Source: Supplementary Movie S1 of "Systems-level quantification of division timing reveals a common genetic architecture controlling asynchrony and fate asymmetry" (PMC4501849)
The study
The authors knock down genes one at a time by RNAi, film C. elegans embryos in 3D over time, trace every cell with automated lineaging software, and ask which genes control differences in division timing between sister cells.

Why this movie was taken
It is the untreated reference, one wild-type embryo filmed from the 4-cell stage to the comma stage. Red is the lineaging markers, histone fusions that label nuclei (pie-1::H2B::mCherry and H3.3::mCherry). Green is PHA-4::GFP, used as a pharynx-specific tissue marker. Single panel: a 3D projection of raw confocal stacks, ventral view, anterior to the left. The methods give 41 planes 0.71 µm apart, every 1.5 min for 240 time points at 20°C, with pinhole size changed between four time blocks. The movie has 240 frames, probably one per time point, but this is not stated. No clock or scale bar is visible in the first and last frames.

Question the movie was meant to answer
How do nuclei divide and move during normal embryogenesis, and when and where does the tissue marker appear?

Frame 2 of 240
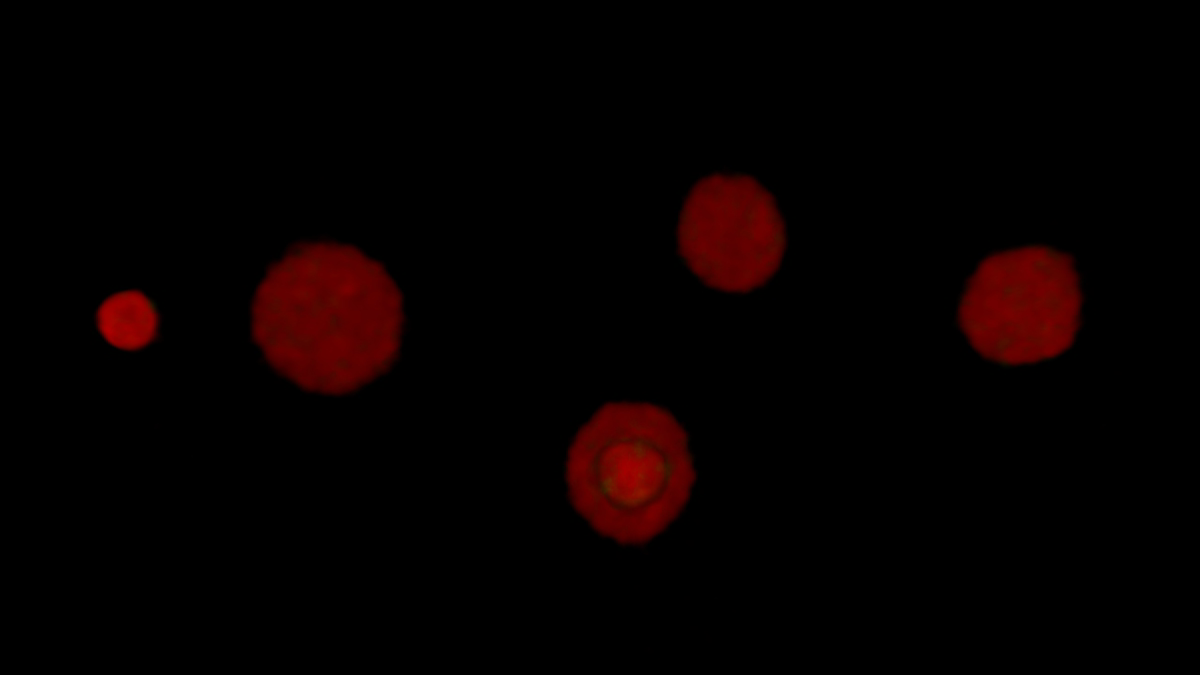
The embryo is at the four-cell stage, with four large nuclei and no sign of pharyngeal fate. The histone fusions mark chromatin only, so membranes and eggshell are unseen. From position, the anterior nucleus is probably ABa and the posterior one P2, while the middle pair should be ABp and EMS, which this view alone does not separate securely. All four are rounded and evenly filled, and the three that can be outlined gain about 30 to 45% in projected area since the first frame. Their chromatin is therefore decondensed and the nuclei are still growing, as in interphase.

The small, bright body beyond ABa is probably a polar body, its compact DNA a discarded product of meiosis. A similar one overlaps a middle nucleus in projection; one frame earlier it lay at that nucleus's edge, so it is a separate body rather than part of it.

In C. elegans, unequal divisions and cell signalling give each blastomere a fixed lineage and its own cell-cycle length. From other work, ABa and ABp divide nearly together, then EMS, then P2. This untreated embryo supplies the normal timing against which RNAi embryos are compared, especially between sisters. The histone signal here is presumably maternal. PHA-4, a FoxA factor that specifies pharynx, normally appears much later in descendants of ABa and of EMS; the faint flecks here are probably background.

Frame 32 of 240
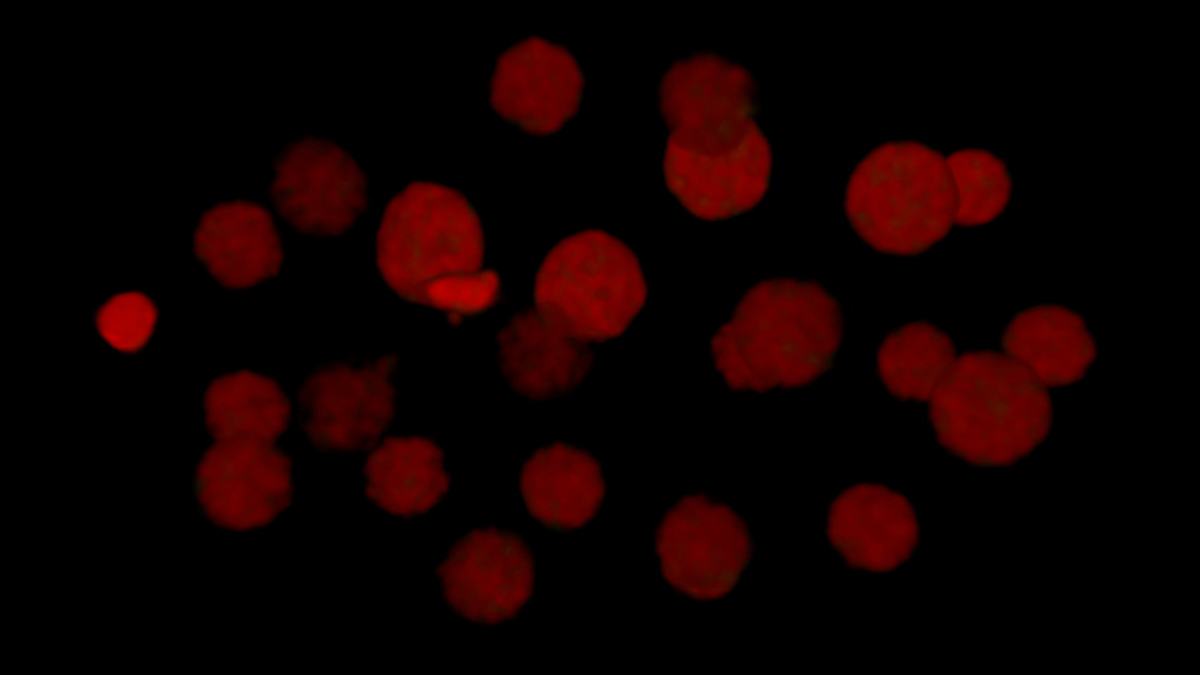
The embryo has cleaved from four to about two dozen cells, and each lineage keeps its own clock. First the anterior nucleus and one middle nucleus divide together, identifying them as ABa and ABp. The other middle nucleus, still in interphase, is therefore EMS, resolving the earlier uncertainty; it divides next, then P2. AB descendants divide nearly in unison twice more, with chromosomes condensed in most of them before the last round. Rounds are about ten frames apart, or 15 minutes if each frame is one time point.

The larger nuclei now are probably MS, E and C daughters, which divided before that last AB wave. The many smaller ones are mostly AB daughters whose nuclei have just reformed and are still swelling. In other work, unequal CDK regulators and replication checkpoint activity slow P-lineage cycles.

The body overlapping ABp moved independently among the anterior cells, supporting a polar body. PHA-4::GFP has not risen above background.

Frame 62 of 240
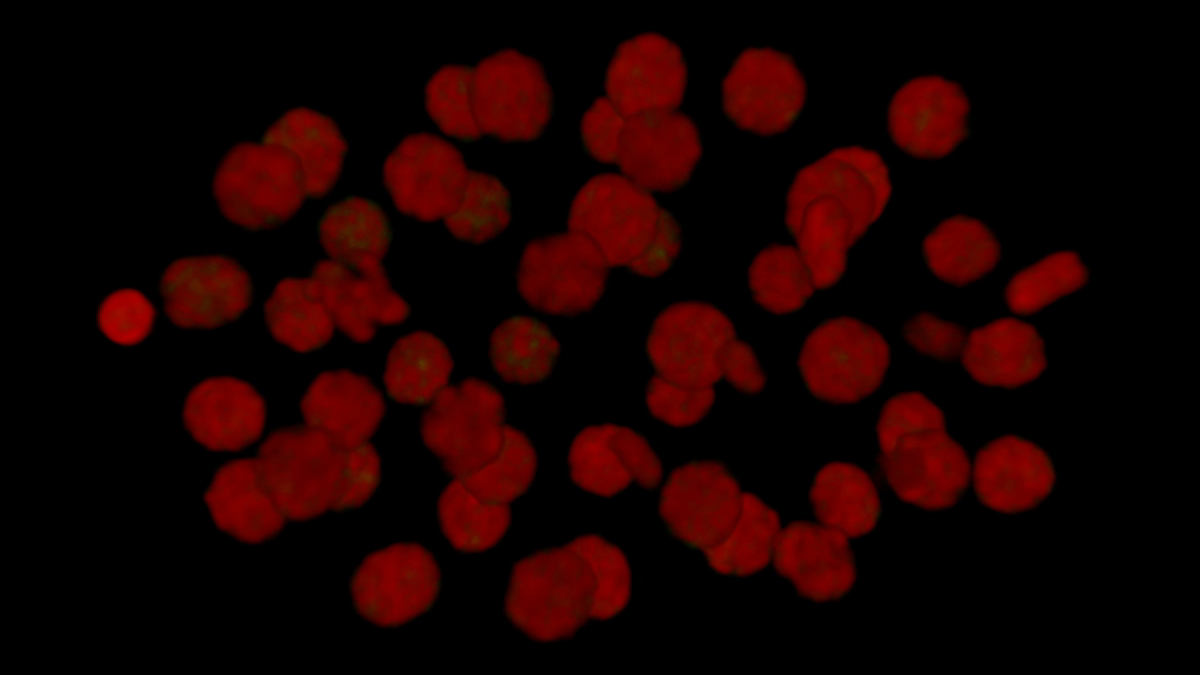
The embryo roughly doubles to about fifty visible nuclei, as each lineage divides on its own schedule. Several large nuclei divide first, around frames 33 to 35 and 38 to 40, leaving smaller, freshly reformed ones; these are probably MS and then C descendants. The AB wave follows and peaks around frames 45 to 46, when many nuclei become compact plates or separating sets while larger neighbours stay rounded. Around frames 50 to 53 a few anterior and posterior nuclei, probably MS and C descendants, divide after the AB daughters have re-formed. A lull comes next, and by now only scattered nuclei have condensed.

This AB round came 17 to 18 frames after the last, against 10 to 11 before, so the cycle is lengthening. In other work, AB cycles also slow as cells shrink, and early on S phase lengthens (PMC4309120). E-cell internalization normally starts in this period, but nuclei alone cannot establish it here.

About six mostly anterior nuclei now carry PHA-4::GFP. They barely differ from their neighbours until about frame 55, then climb gradually to two to four times the typical nucleus, which does not change. So gradual and selective a rise fits first expression in pharyngeal precursors rather than a pinhole change.

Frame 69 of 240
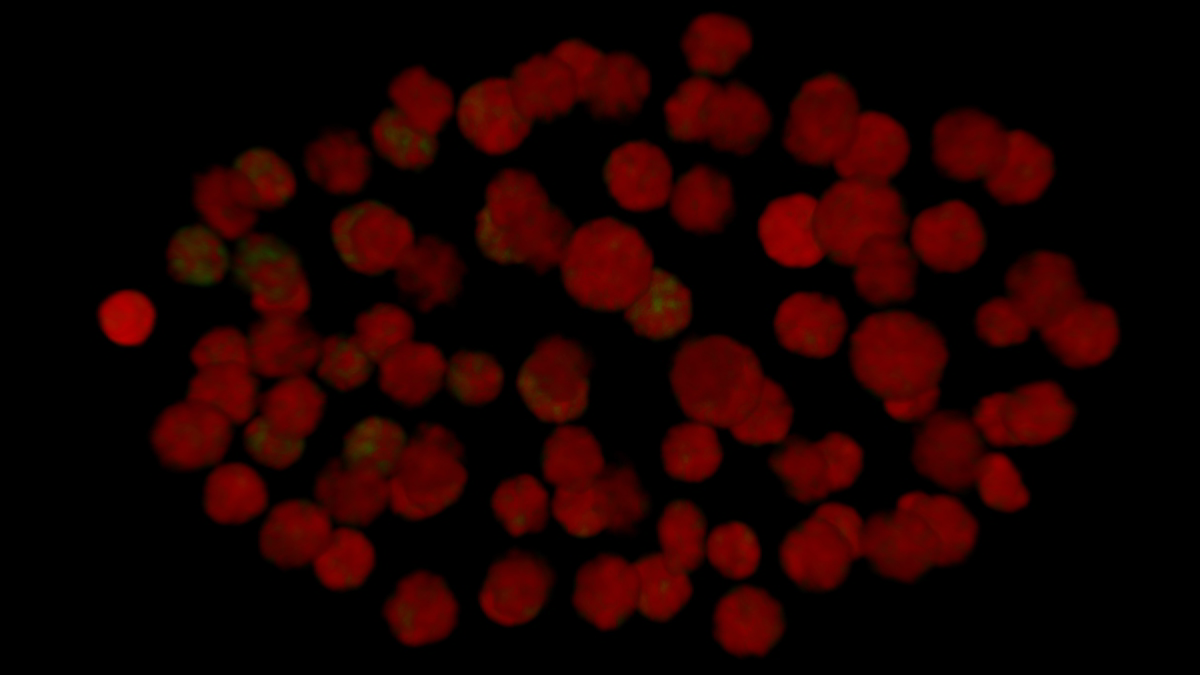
Most AB-derived cells complete another round of mitosis, taking the embryo from about fifty to over eighty visible nuclei. Chromosomes condense and then separate mainly within about three frames, followed by a short tail of late divisions along the mid-posterior flank; nearly all daughters have now reformed nuclei. This wave peaks near frame 65, 19 to 20 frames after the last, so AB cycles continue to lengthen, though only slightly.

A few large central and posterior nuclei stay rounded throughout. They are probably E-lineage cells, which in other work are the first to acquire a G2 phase (PMC9641140), though nuclei alone cannot prove this identity.

PHA-4::GFP now stands out in ten or more mostly anterior nuclei while neighbours stay dark, so expression in these cells has strengthened and spread. Some positive nuclei stayed in interphase while AB cells divided, as expected of MS descendants; other small positive daughters are probably ABa-derived, consistent with the pharynx's dual origin.

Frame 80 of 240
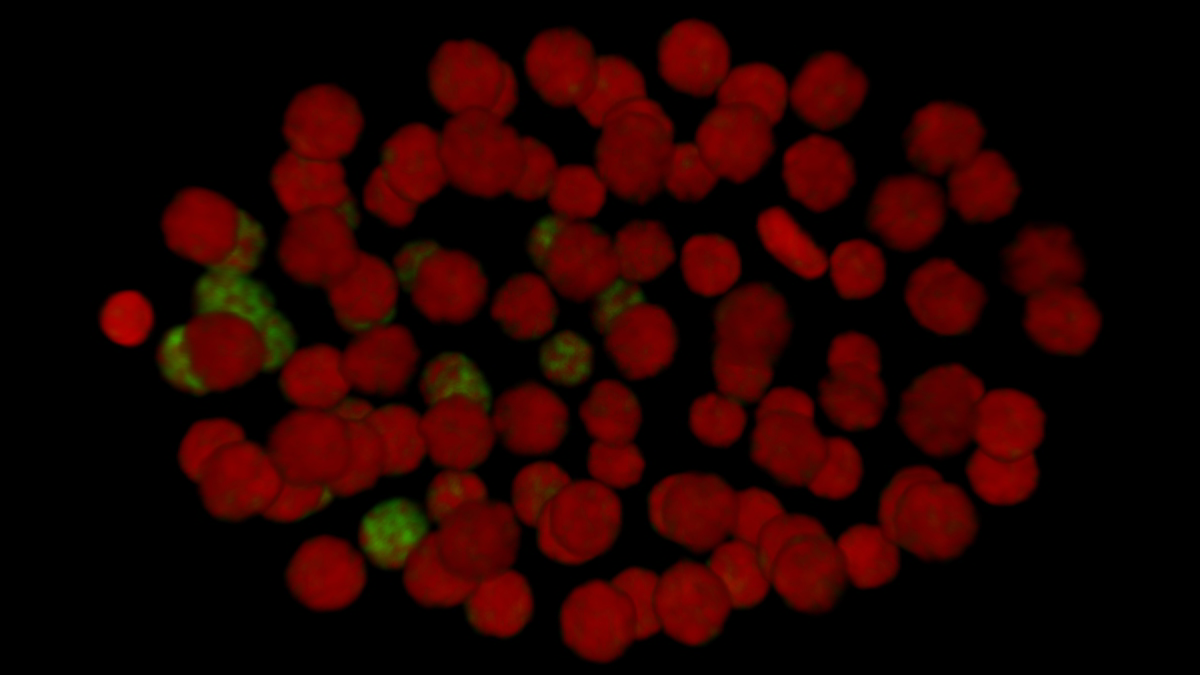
The non-AB lineages now take their turn, while the AB daughters stay in interphase and their nuclei swell. Paired central nuclei, several carrying PHA-4::GFP, form plates around frames 71 to 73 and give small positive daughters, which fits MS. Further posterior nuclei, perhaps C or D descendants, follow by frame 75. The four large central nuclei divide last: three condense near frame 76, and the fourth probably forms the plate seen now. Four late, large nuclei in two left-right pairs strengthen the E-lineage reading. The embryo now shows roughly a hundred nuclei.

PHA-4::GFP brightens most in the far anterior cluster and a few flanking nuclei that did not divide, so accumulation proceeds through interphase. The signal is faint on mitotic chromosomes and recovers in daughters within a few frames, suggesting that fate is inherited. Unlabelled nuclei now overlap several positive ones from the ventral side, perhaps because pharyngeal precursors are sinking inward during gastrulation.

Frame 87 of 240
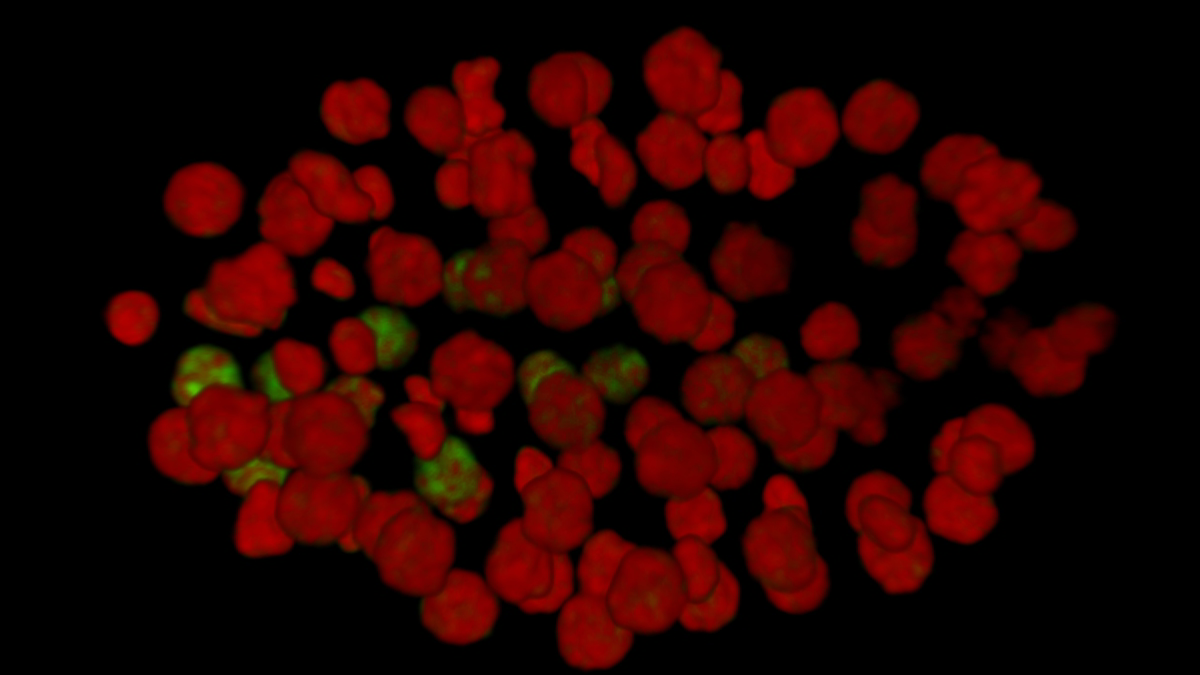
A new mitotic wave is starting, probably in the AB lineage, just as the late non-AB divisions finish. The plate read as the fourth E-lineage nucleus splits by frame 81. Posterior neighbours then divide individually, with plates around frame 83 and separating sets by 85, as expected of C or D descendants. By frames 86 to 87, condensed plates and separating chromosomes appear along both flanks and among anterior cells. Many cells are still in interphase, so this wave has not peaked, although it is already over 20 frames since the last AB peak; the AB cycle is still lengthening.

Most PHA-4::GFP-positive nuclei stay rounded as neighbours divide. A weaker positive nucleus is now visible farther back near the midline; it could be E-derived, since PHA-4 is also expressed in gut, or a previously hidden MS descendant. A bright nucleus on one flank becomes covered by unlabelled ones, consistent with continued internalization, though embryo rotation could contribute.

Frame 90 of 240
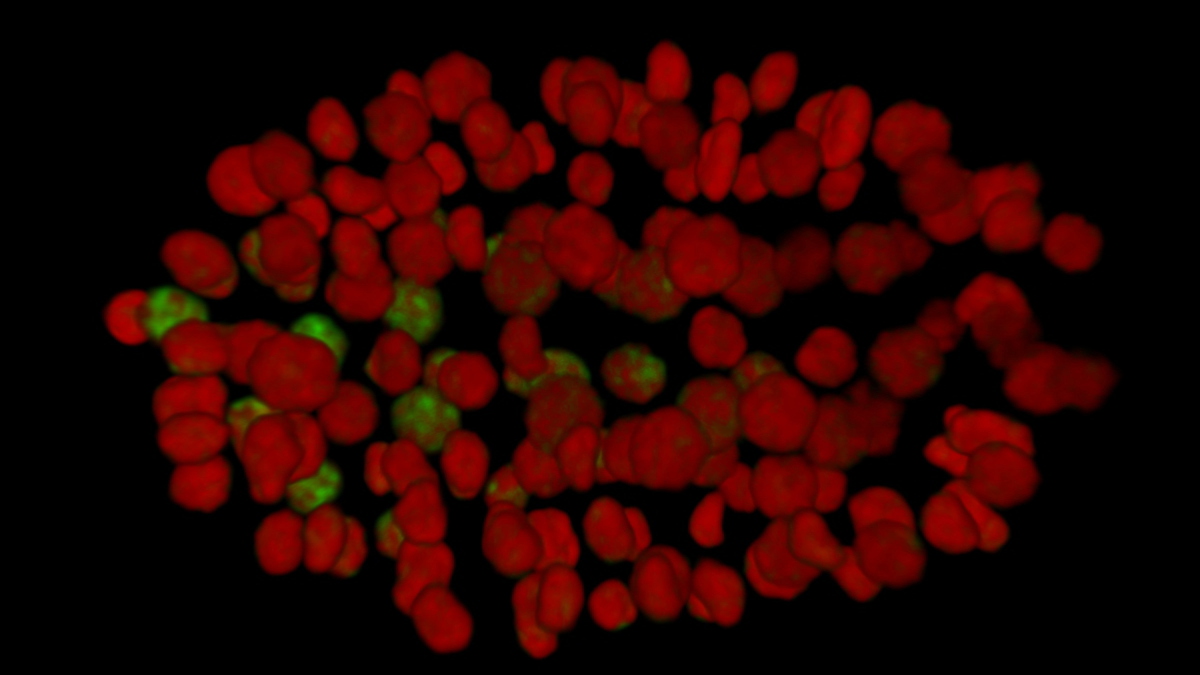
The AB lineage completes most of the division wave that was starting, probably taking it from 64 toward 128 cells. Plates and separating chromosome sets are commonest along both flanks and the anterior around frame 88. By frame 90 most have become pairs of small, oval nuclei, whose daughters are just decondensing, and well over a hundred nuclei are visible. This peak follows the previous AB one by roughly 22 frames, so the cycle keeps lengthening, yet mitosis itself still takes only a few frames.

Two rows of large nuclei flanking the midline stay in interphase, so the non-AB clocks remain offset. Some carry faint PHA-4::GFP, which suits E-derived cells but does not exclude MS descendants.

Two bright positive nuclei, probably MS-derived, also do not divide. The far anterior positive nucleus, in contrast, appears to give two positive daughters, and small, weakly positive nuclei emerge among the freshly divided anterior cells. These are probably ABa-derived pharyngeal precursors that inherited PHA-4 or are starting to express it.

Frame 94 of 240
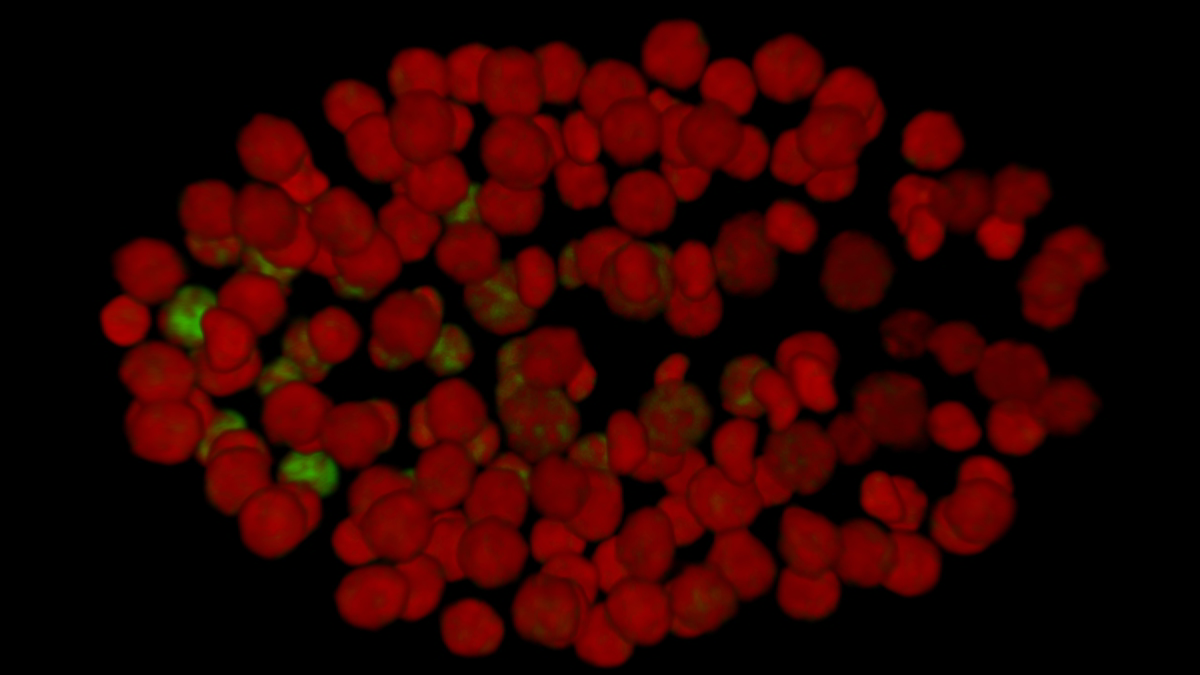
The timing offset between lineages now reverses: AB daughters enter interphase while many of the large non-AB cells divide. Across the embryo, AB nuclei round up and swell as their chromatin decondenses. Along both midline rows, nuclei form plates or separating sets from frames 91 to 94, and posterior neighbours, probably C or D descendants, follow. This fits MS descendants dividing roughly 20 frames after their previous round.

The weakly PHA-4::GFP-positive midline cell condenses, forms a plate at frame 93 and splits by frame 94, while the large, faintly positive nuclei beside it stay in interphase. It is therefore more likely MS-derived than E-derived; the undivided neighbours fit the slower E clock. The two bright, probable MS nuclei give way around frames 92 to 93 to smaller, dimmer positive ones, suggesting that they divided and shared their PHA-4, though overlying nuclei hide the plates. Two bright anterior nuclei remain undivided, so pharyngeal precursors do not share one cell-cycle schedule.

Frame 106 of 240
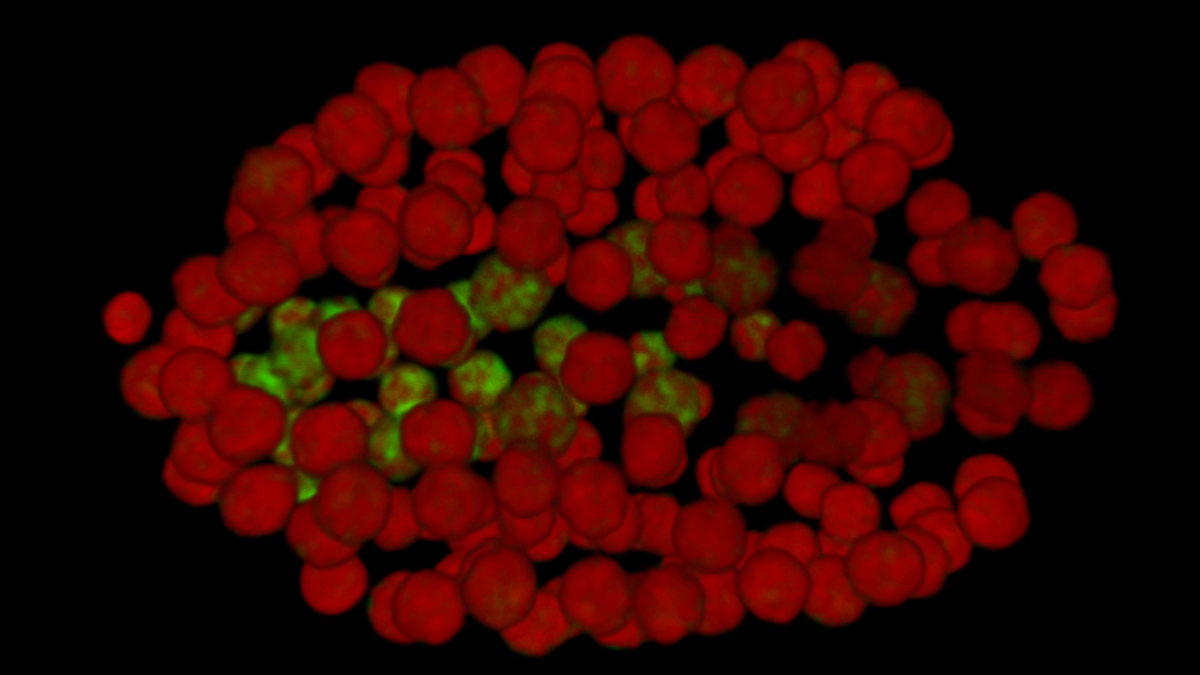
Division pauses across most of the embryo while the pharynx and gut programs build up. A few posterior cells, perhaps C or D descendants, finish mitosis around frames 94 to 100. After that nearly all nuclei stay rounded, and AB nuclei keep swelling 18 frames after their last mitotic peak.

The large midline nuclei now resolve into two rows of about four. Those farther back were almost unlabelled but gain speckled PHA-4::GFP from about frame 96. Their number, left-right pairing and lack of division fit the eight-cell E stage, with PHA-4 switching on along the gut primordium. Neighbours stay dark, so a pinhole change is unlikely to explain it.

Farther forward, smaller positive nuclei brighten and form a denser cluster near the midline, where they had been scattered and partly hidden. Probably ABa- and MS-derived precursors are assembling the pharyngeal primordium just ahead of the gut. Unlabelled nuclei lie over several of them, consistent with continued internalization, though shifting cells also expose positive nuclei that were already there.

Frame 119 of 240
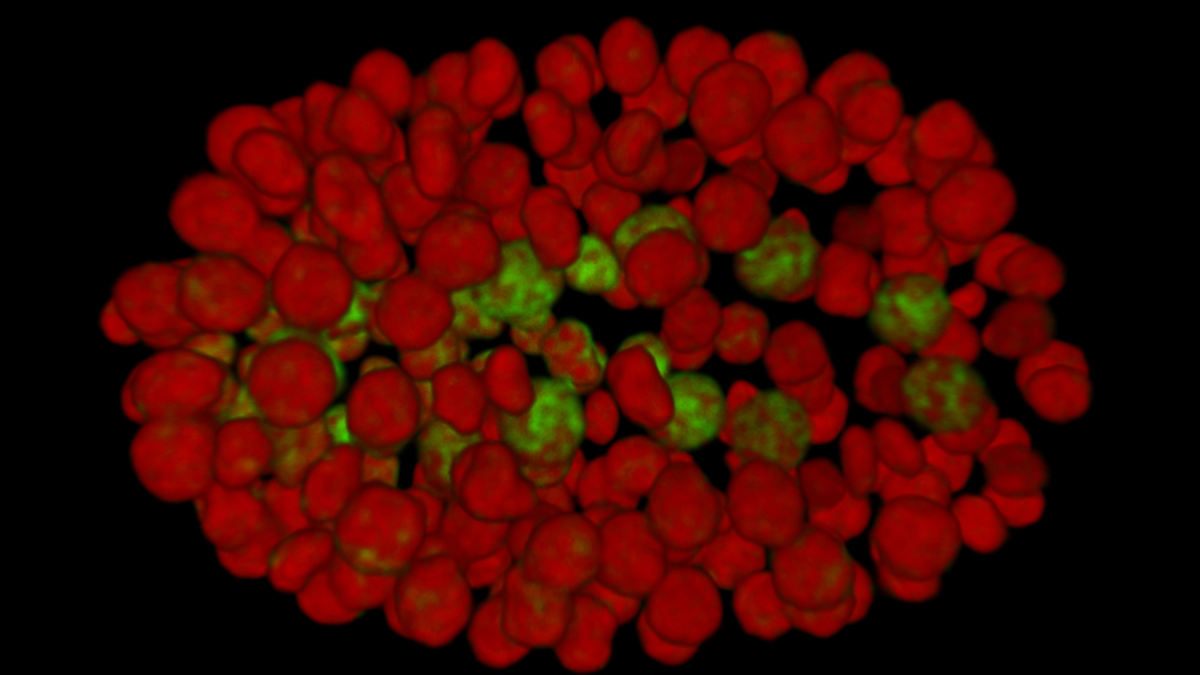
The AB lineage enters another division round while the gut precursors stay in a long interphase. Nuclei remain round until about frame 113. By frames 117 to 119, small oval or paired nuclei appear along both flanks and anteriorly, among large nuclei that have not yet divided. At roughly 30 frames after the previous AB peak, this wave extends the slowing and looks less synchronous.

None of the large midline PHA-4::GFP-positive nuclei divides, and they now resolve as two rows of four, strongly supporting the E8 gut primordium. Their reporter rises fairly steadily, including in pairs not covered by other nuclei, so uncovering alone cannot explain it. Two large, unlabelled nuclei beside the rear pair give way to smaller ones by frame 119; these are perhaps dividing C or D descendants.

Pharyngeal precursors probably divide too: several anterior positive nuclei become smaller and dimmer, and one bright midline nucleus turns compact and irregular. More unlabelled nuclei now cover the cluster, so some of this dimming could be masking.

